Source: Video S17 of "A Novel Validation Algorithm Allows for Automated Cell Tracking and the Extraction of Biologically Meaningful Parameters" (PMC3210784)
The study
The authors film unstained cells in culture dishes by automated time-lapse microscopy, and develop and test software that detects cells, follows them from image to image and checks its own tracks for errors. Most of the work uses adult pancreatic stem cells from rat.

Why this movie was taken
It belongs to an additional experiment (data set D) with a second cell type, human dermal fibroblasts in passage 7, grown from explants of isolated dermis in DMEM with 10% serum at 37°C and 5% CO2. The cells are unlabelled and no treatment is described; grey values come from transmitted light only. Four positions were filmed over more than 10 days; this is position 3 of 4, a single panel. The paper describes a 4x phase-contrast objective and 1.6 µm raw pixels, but does not state the frame interval or contrast mode for this data set, and the movie may be rescaled. No clock or scale bar is visible in the first and last frames. Many frames are repeats (about 471 distinct of 1411).

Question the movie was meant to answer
How do the number of cells, their size and the area they cover behave over time, and can the tracking software handle this cell type?

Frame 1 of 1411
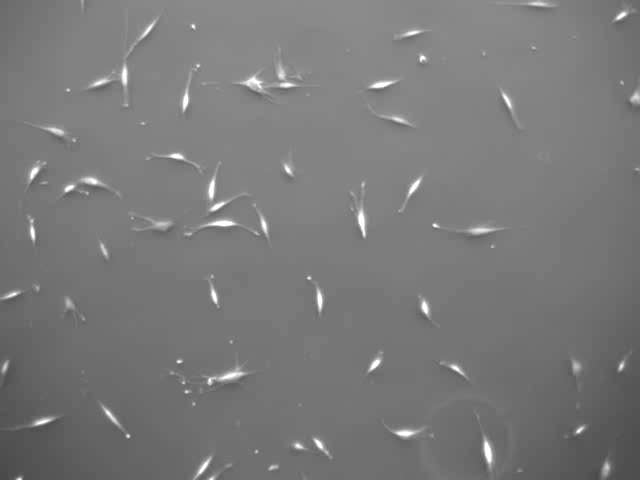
These are human dermal fibroblasts, the connective-tissue cells that make and remodel the collagen matrix of skin, here growing on bare plastic in serum. Such cells attach through integrin-based focal adhesions, pull on them with actomyosin stress fibres, and crawl by extending a leading protrusion and retracting a tail; serum supplies mitogens such as PDGF and adhesive proteins that support spreading and division. By passage 7 they have divided many times since leaving the dermis but would usually still proliferate. Over days, the movie tests how division and loss set cell number, and how spreading and crowding set cell size and covered area.

At the start the population is sparse: roughly fifty cells, most without neighbours, leave the greater part of the dish bare, so space should not yet limit division or migration. The cells are already attached and polarised, with spindle bodies, bright where they are thickest around the nucleus, and thin processes at one or both ends. A few have several arms, perhaps probing different directions or changing course. Bright beads at process tips and beside one ragged cell could be retracting ends, shed fragments or debris. I see no clear dividing pair; one small rounded object could be a detached or dying cell.

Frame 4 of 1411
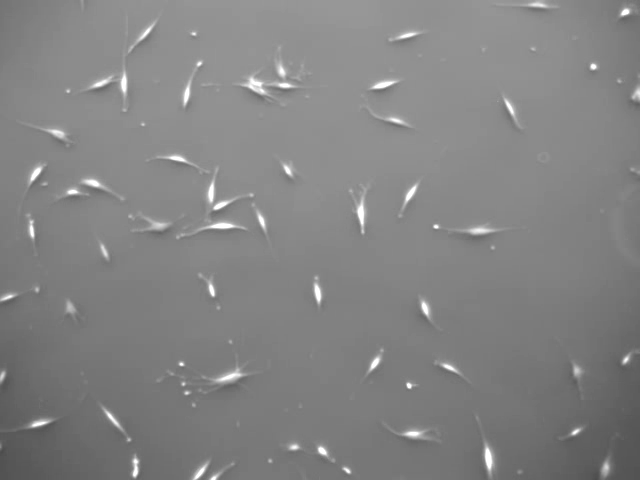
The fibroblasts are remodelling their protrusions faster than they move their bodies, as expected when arms are tested, kept or withdrawn before traction shifts the whole cell. This is probably a single acquisition step, roughly half an hour if the 471 distinct images span about ten days. Most cell bodies stay near where they were. One isolated central cell has pulled in its bead-tipped process, shortening to a compact spindle, probably as adhesions released and actomyosin contracted. A long cell in the central-left group withdraws one end while advancing the other, a small net step, and a cell near the lower edge now has a forked end.

Around the ragged cell, thin strands now connect it to several beads, favouring process tips over debris there. The rounded object noted earlier has left its place, and small bright bodies appear elsewhere; these are probably loose or floating cells or fragments. I see no clear division.

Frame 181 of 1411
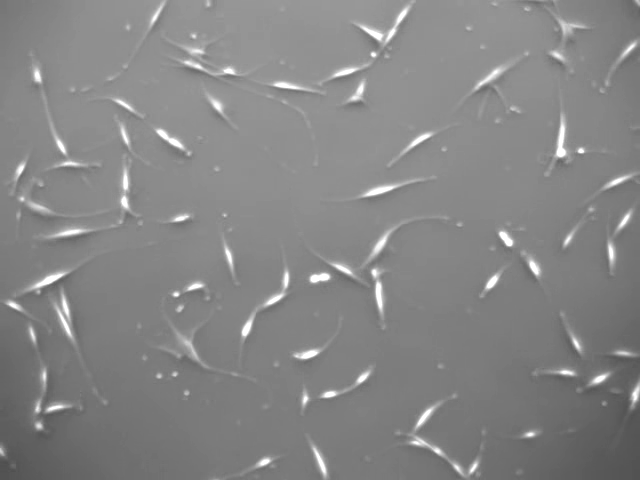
The fibroblast population is growing: roughly 50 cells have become 75 to 80 over perhaps 30 hours by the inferred interval, and division clearly contributes. Early on, an isolated spindle in the upper centre rounds within one acquisition step, becomes a doublet about two hours later, and its halves crawl apart as two small cells within about another hour, as expected of mitotic rounding, cytokinesis and re-spreading. In the last steps a single spindle in the open centre likewise rounds into a touching bright pair. Migration across the field edge could also add cells, and some rounded bodies could be dying.

Spindle cells have crawled far enough to redistribute across the field, and several now touch end to end or overlap. Much bare plastic remains, so crowding should not yet limit proliferation. Many cells are also longer and more fully spread, probably from stronger adhesion.

The ragged cell becomes a dim, thin body with long arms and creeps about one body length; the multi-armed cell near the top also advances slowly, drawing out a long tail. Opposing arms may pull nearly in balance, or these may be ageing cells. Most beads beside the ragged cell no longer join its arms, so shed remnants or debris now seem likelier than the process tips I favoured earlier.

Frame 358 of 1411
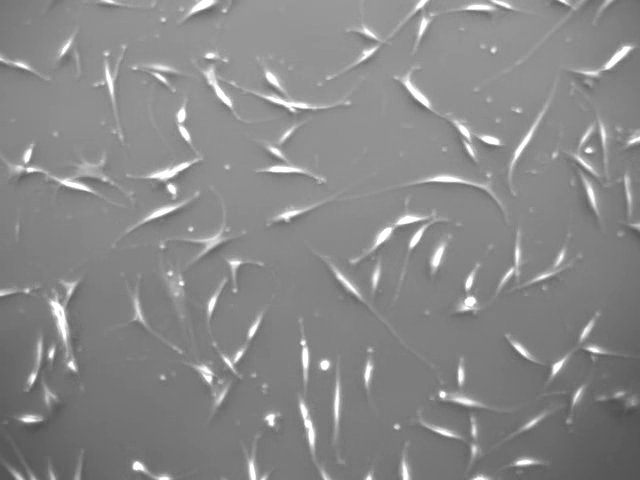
The fibroblasts keep proliferating: 75 to 80 cells have become about 110 over perhaps another 30 hours at the inferred interval, a net doubling time of two to three days if exchange across the edges balances. Rounded cells recur at different sites without accumulating, as expected if many are brief mitoses. The touching pair in the centre separates within about two hours, and its halves re-spread as short spindles that crawl away in opposite directions, so this was a division.

More cells now meet, and some lie side by side in small clusters, notably at the lower left, but bare plastic still dominates and neighbours keep rearranging. Contacts therefore seem transient, with no clear halt to division. Some cells draw out very long, thin processes, probably because rear adhesions release slowly.

The ragged cell flattens, then creeps about another body length toward the upper beads, which now lie over its body. They may be stuck to its surface or being engulfed; either reading favours debris.

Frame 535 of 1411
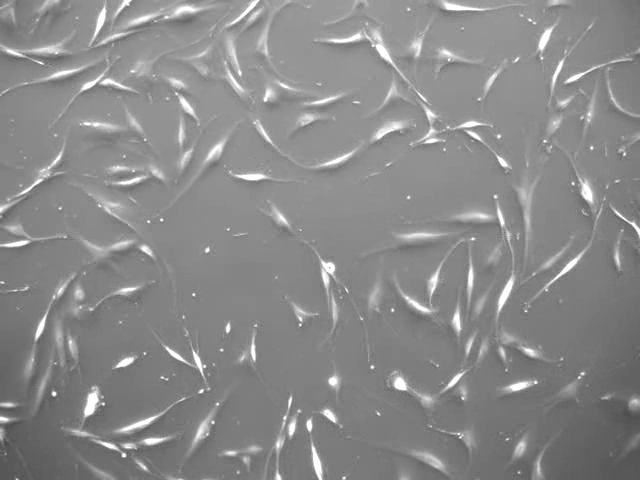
The fibroblasts keep multiplying while starting to organise collectively. Roughly 110 cells have become perhaps 140 to 150, a smaller proportional rise than before, though overlap makes the count uncertain. Bright rounded cells still come and go, including a pair near the lower edge that probably represents daughters; ragged bright bodies could be dividing or dying.

At the left, elongated cells now form a curved band that keeps its course while members shift within it. This corrects my view that contacts are only transient. Colliding fibroblasts typically glide into parallel alignment, so local crowding may be guiding these cells, although the centre-left remains open. Many cells look broader and dimmer, suggesting flattening, but sharper focus limits any size comparison.

The long-tailed central cell exposes a cost of crawling: its trailing strand thins and largely disappears, leaving small fragments fixed near the former tip. Probably the rear adhesions held until the membrane tore, which could also supply some of the beads.

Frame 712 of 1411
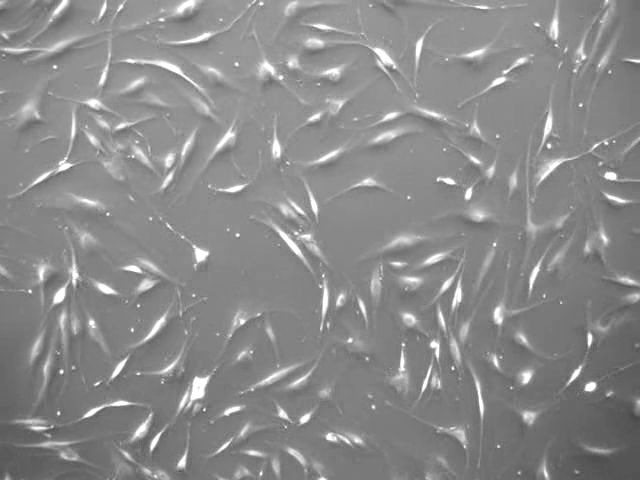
The fibroblasts are still increasing, to perhaps 170, and are now spreading into the remaining open ground as well as thickening existing groups. The central-left gap shrinks as cells enter its margins. Late in the interval, one cell leaves the crowded upper-left edge with a broad, bright front and a long beaded tail. It reaches a fixed bead in the bare area, confirming real crawling. Contact repulsion from neighbours probably biases such cells outward, though random migration could also fill the gap.

Cells right of centre become denser and mostly parallel. The left-hand band instead loses its smooth upper curve, leaving a looser, roughly parallel bundle: my note made it sound more durable than it is. Alignment here seems local and continually rebuilt by collisions.

Compact bright bodies still appear and disappear. Two lie close together at the upper right, perhaps new daughters. Division probably continues despite crowding, with no clear arrest yet.

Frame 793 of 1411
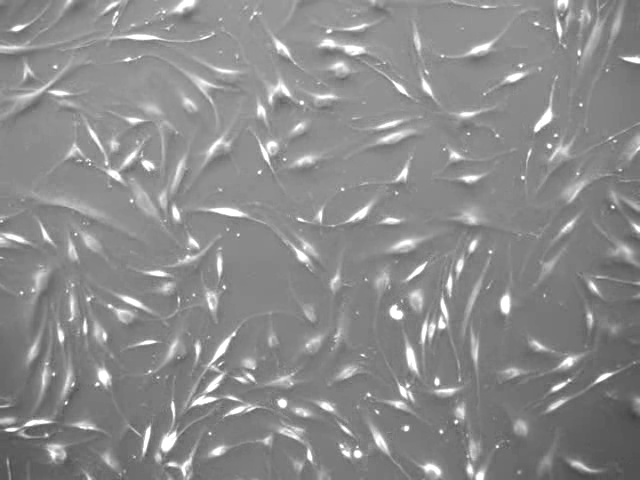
The fibroblasts keep dividing, to perhaps 190, while contacts increasingly redirect their crawling. The cell that had ventured into the centre-left gap shows this: it drew in its beaded tail, contracted to a compact body, then re-extended toward the lower groups. There it met a spindle coming the other way tip to tip. The two stayed close for hours, then the newcomer drew back while the explorer flattened at the gap's margin. This resembles contact inhibition of locomotion, in which touching fibroblasts collapse protrusions and repolarise (PMC4761371), though random reversals remain possible. I therefore overstated this cell as filling the gap.

Cells on the gap's upper right instead glide in file along a curved path toward the left-hand cells, probably guided by one another, so the gap is ringed but still open. The bright clump below it separates into several spindles, and that region becomes densely packed. New compact bodies, including a close pair at the lower edge, suggest continuing mitosis, though some may be dying.

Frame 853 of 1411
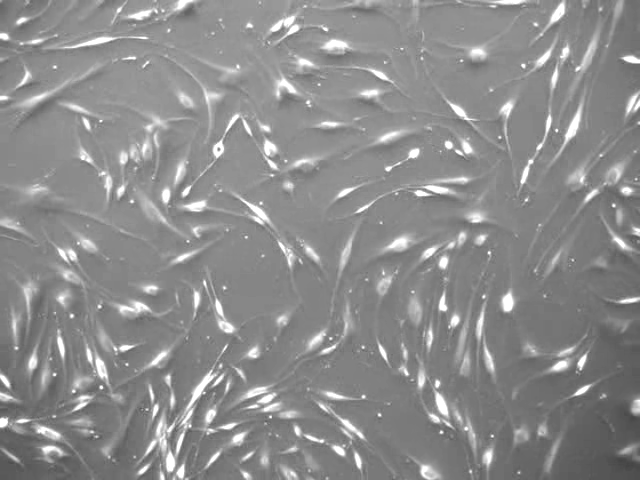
The fibroblasts are sorting into aligned streams, so crowding now shapes where they go more than it fills the bare plastic. Over perhaps ten hours, cells at the lower centre pack into a steep parallel bundle that fans into an arc. Right of centre, others line up along a curved column. Cells between these groups move into them, leaving cleared ground there, while a spindle on the right margin of the centre-left gap lengthens in line with its neighbours below. Gliding alignment after collision probably drives this, with actomyosin and adhesions reinforcing the shared axis.

Numbers still rise, by roughly a tenth to a little over 200, although overlap makes any count approximate. Near the upper centre-left, a broad, multi-armed cell narrows late to a compact body between thin strands, possibly rounding for mitosis; no division is seen. Two compact bright bodies, one right of the column and one at the lower edge, persist throughout, too long for ordinary mitosis. I therefore leaned too readily on compact bodies as signs of division; some are probably stalled, poorly attached or dying.

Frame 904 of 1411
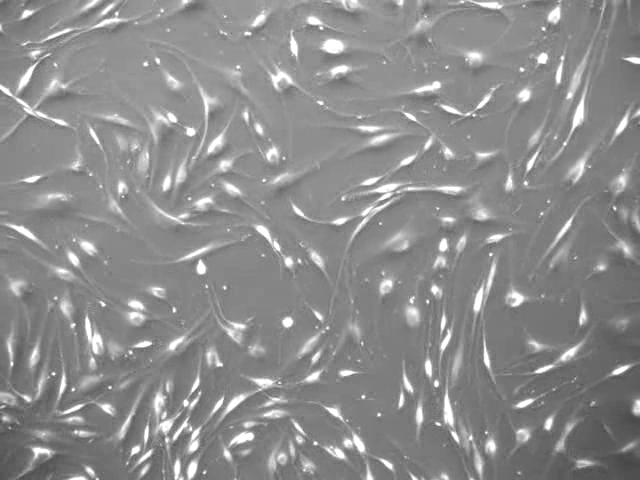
The fibroblasts keep linking into long streams while still dividing beside them. Just right of the curved column, a spindle anchored at both ends rounds within one acquisition step, becomes two-lobed about an hour later and then separates: one daughter stays along the column, the other crawls off almost at right angles. No neighbour lies close enough to mimic this, so it is a clear mitosis and re-spreading.

On the right of the centre-left gap, the lengthening spindle bends its upper end into line with the row above, until several cells form one arch curving down toward the lower groups, which fits contact-guided alignment. The steep lower bundle instead loosens: its packed cells contract, one into a ragged bright body, then spread as shorter, more separate spindles.

The gap stays mostly bare, but one spindle crawls up alongside a forked neighbour's arm and, late on, a teardrop-shaped cell beyond its tip is probably the same one. A cell at the gap's lower right margin rounds up abruptly where it was anchored, as expected entering mitosis, though no daughters are visible yet.

The persistent compact body right of the column flattens and regrows arms, so my suggestion that it might be dying was wrong. The earlier compact cell between thin strands gives way to two bodies that move apart along one line, by division or by unstacking.

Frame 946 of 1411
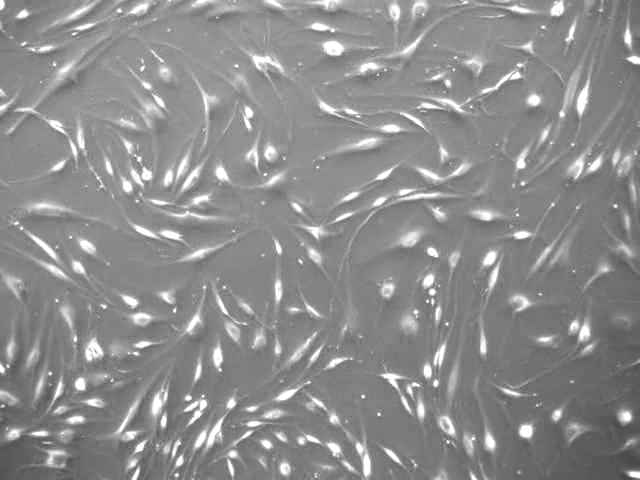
The fibroblasts keep rebuilding their streams, and contact does not always turn a cell away. In the centre-left gap, the teardrop cell meets the long spindle above it, spreads against it, pushes out a protrusion on the far side, then probably emerges there as a spindle in the parallel row. Fibroblasts can cross under or over one another, so my contact-inhibition reading fits some encounters, not all. Meanwhile two cells slide down the gap's right margin, one stretching into a thin vertical strand, probably with traction at both ends, and the gap narrows from that side.

Division continues around the gap. Just below it, a spread cell rounds within one step, becomes a doublet about an hour later, and its daughters slide apart along the arc. The cell that rounded at the gap's lower right margin stays round for about an hour, then elongates; two slim cells later lie there, consistent with division or with a neighbour arriving. Farther to the lower right, a star-shaped cell retracts its arms and stays compact for hours, unlike an ordinary mitosis.

In the curved column, elongated bodies give way to a string of bright beads, perhaps a fragmenting cell or torn process. Loss may therefore accompany growth; the number rises by only a few per cent.

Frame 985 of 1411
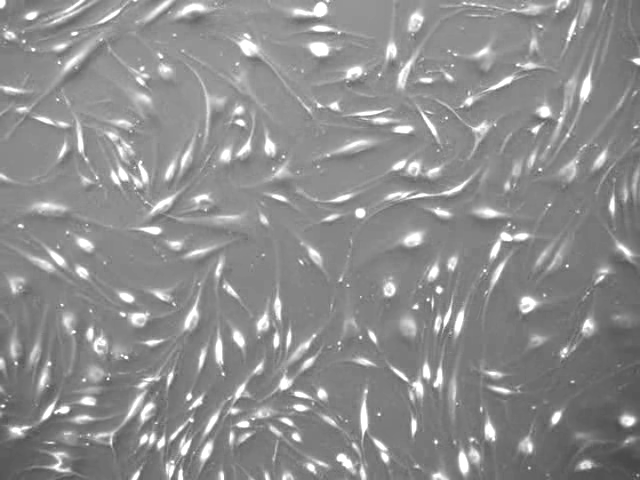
The fibroblasts are withdrawing and rebuilding connections around the bare patch left of the curved column. The long process arching over this patch thins, becomes beaded and breaks into short segments during the second half of the interval, as expected when tension outlasts adhesion or a cell sheds its tail. A faint, splayed foot at its lower end stays fixed; it may belong to that process or to another very thin cell.

Two neighbours react differently to this foot. A small spindle crawls to it, broadens into a ragged edge, then probably turns back toward the lower bundle. Another leaves the forked group, draws a long trailing strand and stalls just short, suggesting contact guidance and repulsion both operate.

In the column, parallel spindles now lie among the beads, so any loss was local. The bright body at its top disappears late, perhaps by detachment or death. A new round body near the arch stays undivided for hours, arguing against ordinary mitosis. Cell number shows no clear change.

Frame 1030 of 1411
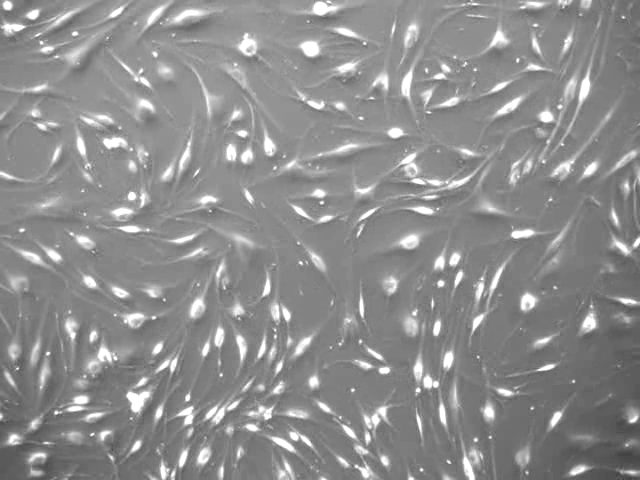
A fibroblast below the splayed foot is a candidate for division. This long spindle shortens, becomes ragged, then rounds at the same site; within a few hours at the inferred interval the bright body enlarges and separates into at least two bodies that put out arms. That order fits mitotic rounding, cytokinesis and re-spreading, although its ragged outline could also be blebbing and a passing neighbour could contribute. To its right, a second spindle climbs to the short row below the foot, rounds within one step and ends the interval as a smooth doublet, a cleaner sign of mitosis.

The round body near the arch follows another course: without visible division it becomes ragged, sends out several arms and flattens into a thin, star-shaped cell. Adhesion has probably been rebuilt, so it was alive, and not in ordinary mitosis.

The arch's broken end draws back into a spindle, yet a faint band still runs from the fixed foot toward the arch, favouring a very thin cell there. A small spindle glides up alongside the foot without reversing, supporting contact guidance. The patch stays open, with no clear net change in cell number.

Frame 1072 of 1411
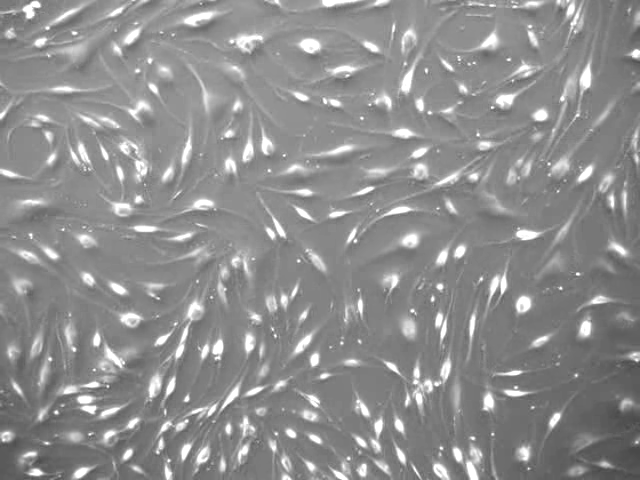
The fibroblasts are joining separate streams by end-to-end alignment, and a division takes part. Below the splayed foot, the doublet seen last separates within about an hour: one daughter crawls left beneath the row, while the other runs right along it and reaches the base of the curved column about three hours after the doublet formed. Neighbouring spindles hold the same course, so an arch links the steep lower bundle to the column, probably through contact guidance and shared tension. The foot's companion spindle stays beside it, so my contact-guidance claim there was too strong; it may simply be stalled.

Left of the open patch, one spindle crawls up from the bundle as another comes down. They end side by side, an encounter resolved by alignment rather than retreat.

The earlier candidate daughters below the foot spread into about three separate spindles. This fits re-spreading after division if one is a neighbour, but does not prove it. At the column's base, the arriving daughter meets compact bodies and they draw into a ragged cluster: piling up or blebbing are both possible. I see no clear net change in cell number.

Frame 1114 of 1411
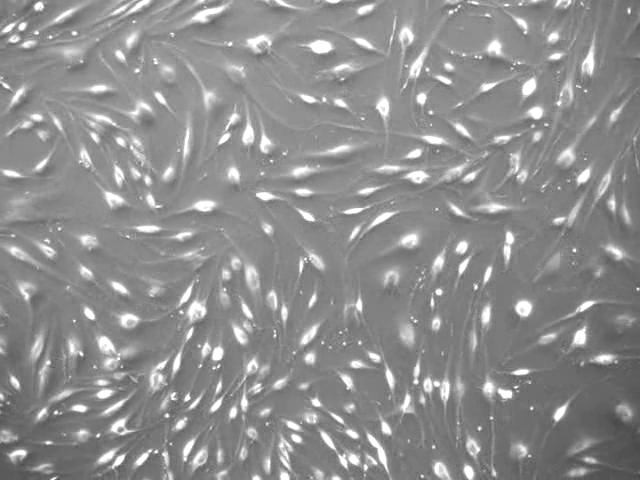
The fibroblasts take apart the arch they had just built, so end-to-end alignment here lasts only hours. In the last third of the interval its right-hand cell draws in the process that reached the column and slides back toward its neighbour. A different spindle climbs from below into the space between, on a steep course along a thin process descending from the splayed foot's companion. My note that the arch largely held was premature; probably new adhesions outweighed the old shared axis.

At the column's top right, a bright spindle drops its long arms and rounds within one step, becomes a doublet about an hour later and separates within about two: a clear division. One daughter crawls away to the right. The other moves in above a climbing spindle, where two bodies are then seen; one of them turns down the column, its origin uncertain. The climber's former neighbour slides down instead, so alignment here does not impose one direction.

The ragged cluster at the column's base resolves into parallel spindles with small beads between them, favouring piling up over blebbing or death. Late on, a ragged bright body surrounded by beads appears to the right, possibly blebbing or dying. Cell number rises slightly at most.

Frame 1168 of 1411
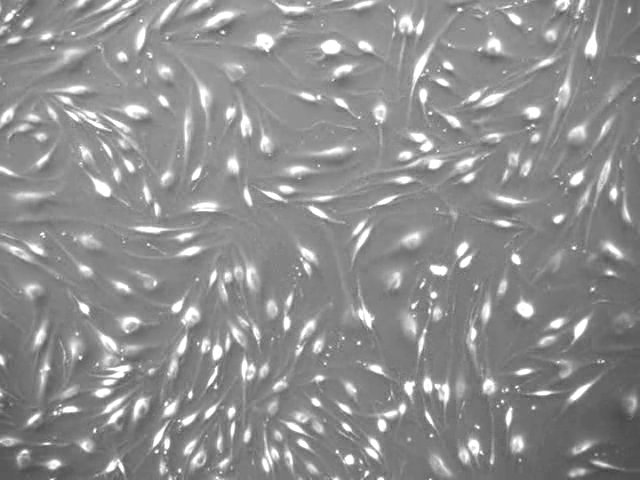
The fibroblasts are still dividing within dense streams. At the upper margin of the curved column's clearing, a spread cell retracts its arms and rounds within about two hours at the inferred interval, leaving a thin strand. It becomes two-lobed, and two spindle bodies then lie nearby, a good match for mitotic rounding, cytokinesis and re-spreading, although neighbours overlap it. At the column's top, another spindle contracts more slowly and ends as a bright dumbbell, perhaps late cytokinesis. The large round body to its right stays undivided throughout, so rounding alone remains a poor sign of mitosis.

Stacked bodies can mislead too: two near the column's upper right overlap, then separate as one crawls down, so they were already two cells.

Beside the splayed foot, the companion and a spindle below converge. A broad faint band curves upward from there, strengthening the thin-cell interpretation. The ragged beaded body at lower right disappears early, leaving beads; death or re-spreading could explain this. Net cell number shows no clear change.

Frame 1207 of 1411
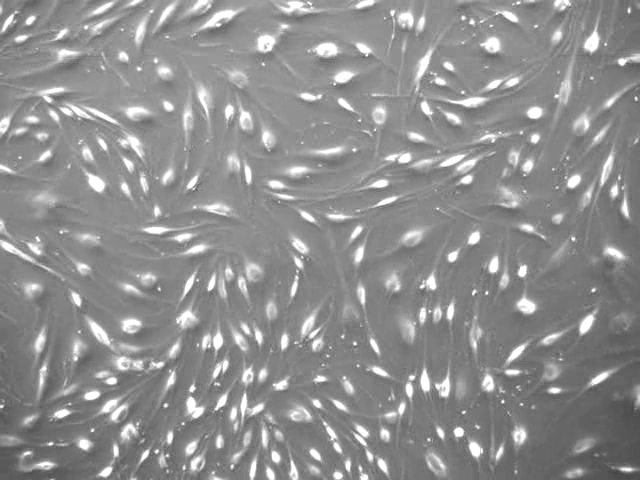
The fibroblasts are separating and sliding past one another while keeping their local axes. In the steep lower bundle, one long spindle works down past a stationary neighbour. To its right, two touching spindles part along the same line, one climbing and one descending, so alignment again sets an axis rather than a direction.

The dumbbell at the column's top completes its division: within about two hours it is two bodies, one staying among the beads and the other crawling up and to the right, more than a body length apart by the end. The pair at the upper margin of the column's clearing also moves apart, as expected of re-spreading daughters. The large round body becomes ragged without dividing, perhaps re-attaching.

Beside the splayed foot, the companion and the climbing spindle overlap and then separate; the smaller body, probably the companion, crawls down and away, so my suggestion that it was stalled was wrong. The foot and its faint upward band remain, supporting a separate, very thin cell.

Left of the bundle, ragged bodies and a string of beads replace stacked spindles, possibly blebbing or cell death. Net number shows no clear change.

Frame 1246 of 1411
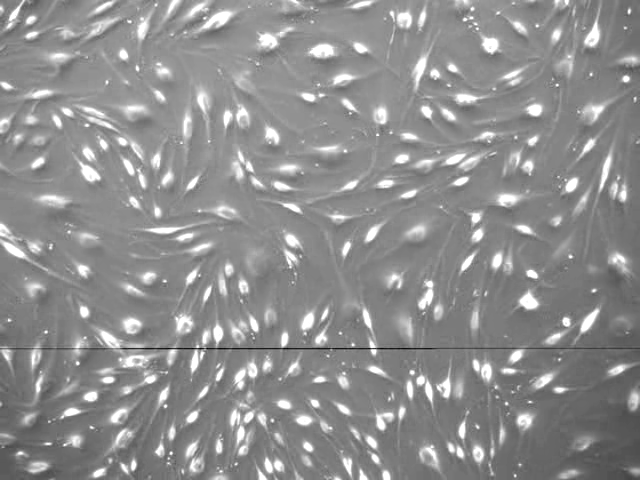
A fibroblast below and to the right of the splayed foot gives another clear sign that division continues in this crowded culture. This anchored teardrop cell rounds within about one acquisition step, stays round for roughly two hours, becomes a side-by-side doublet, then yields two bodies that separate and lengthen into parallel spindles. That order and pace fit mitotic rounding, cytokinesis and re-spreading. Neighbours are close but distinguishable, so chance convergence is unlikely.

Above it, one of three aligned spindles climbs away along the shared axis, while the bright cell above the remaining two stacks against one, again showing independent movement within a stream. Left of the foot, a compact spindle becomes ragged, with trailing beads, possibly from blebbing, death or tail fragmentation.

The foot and its faint band stay put, so that thin cell is still anchored. Net cell number shows no clear change.

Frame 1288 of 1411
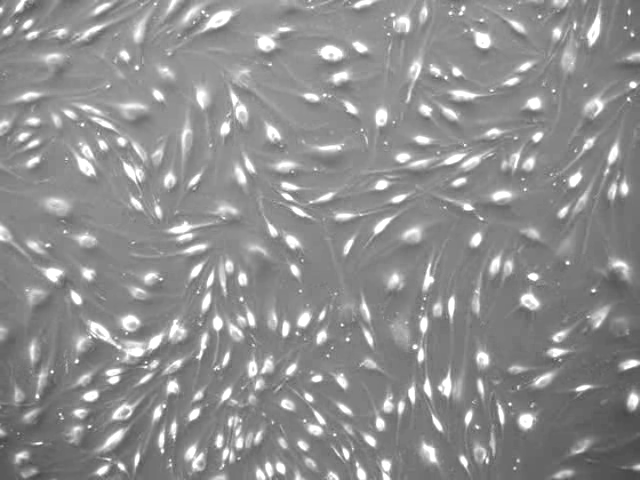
A fibroblast at the left edge shows crawling as a cycle of extension, contraction and regrowth. It begins with a long process reaching down toward the lower groups. Within about two hours at the inferred interval this process narrows to bright segments, then the body gathers into a compact form along its course. Over the next few hours the body elongates again and advances roughly to the former tip. Probably the distal adhesions held while actomyosin pulled the body forward, so this compact phase was motility rather than mitosis.

In the lower-left arc, another body brightens and swells, becomes two-lobed, and two bodies lie along the arc a few hours later. This fits division, but overlapping neighbours make it only a candidate.

Left of the splayed foot, slim spindles now occupy the ragged cell's site and the space just below, weakening my suggestion that it was dying. To the right of the foot, stacked bodies draw out into a steep file. Net cell number shows no clear change.

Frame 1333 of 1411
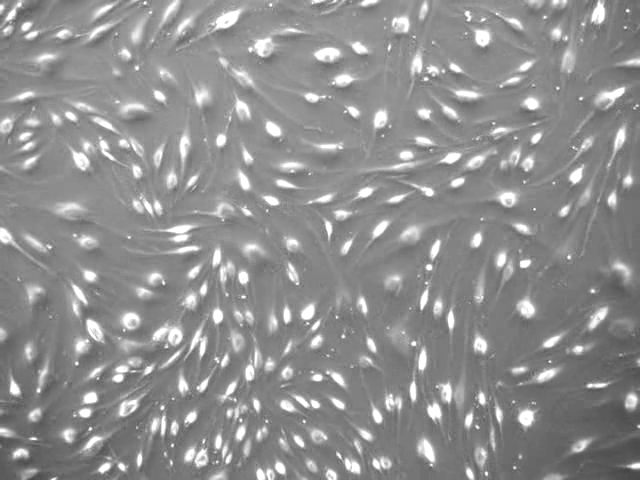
A fibroblast in the lower-left arc crosses between two neighbours by stretching, contracting and letting go behind. Within about three hours at the inferred interval it draws out into a thin bridge from the oval cell at the arc's left to the rounded cell at its right. Its thicker part then shifts rightward, and by the end the bridge is gone and a compact body sits against the rounded cell. Probably the right-hand adhesions held while actomyosin retracted the tail. The spindle ahead climbs away toward the steep bundle. These two may be the candidate daughters from my last note; their parting fits that but proves nothing.

The left-edge crawler catches up with the cell ahead and runs beside it for hours without an obvious reversal. The round cell inside the arc stays undivided, too long for ordinary mitosis.

The splayed foot seems to shift slightly upward with its band, so that thin cell may not be wholly fixed. Net number shows no clear change.

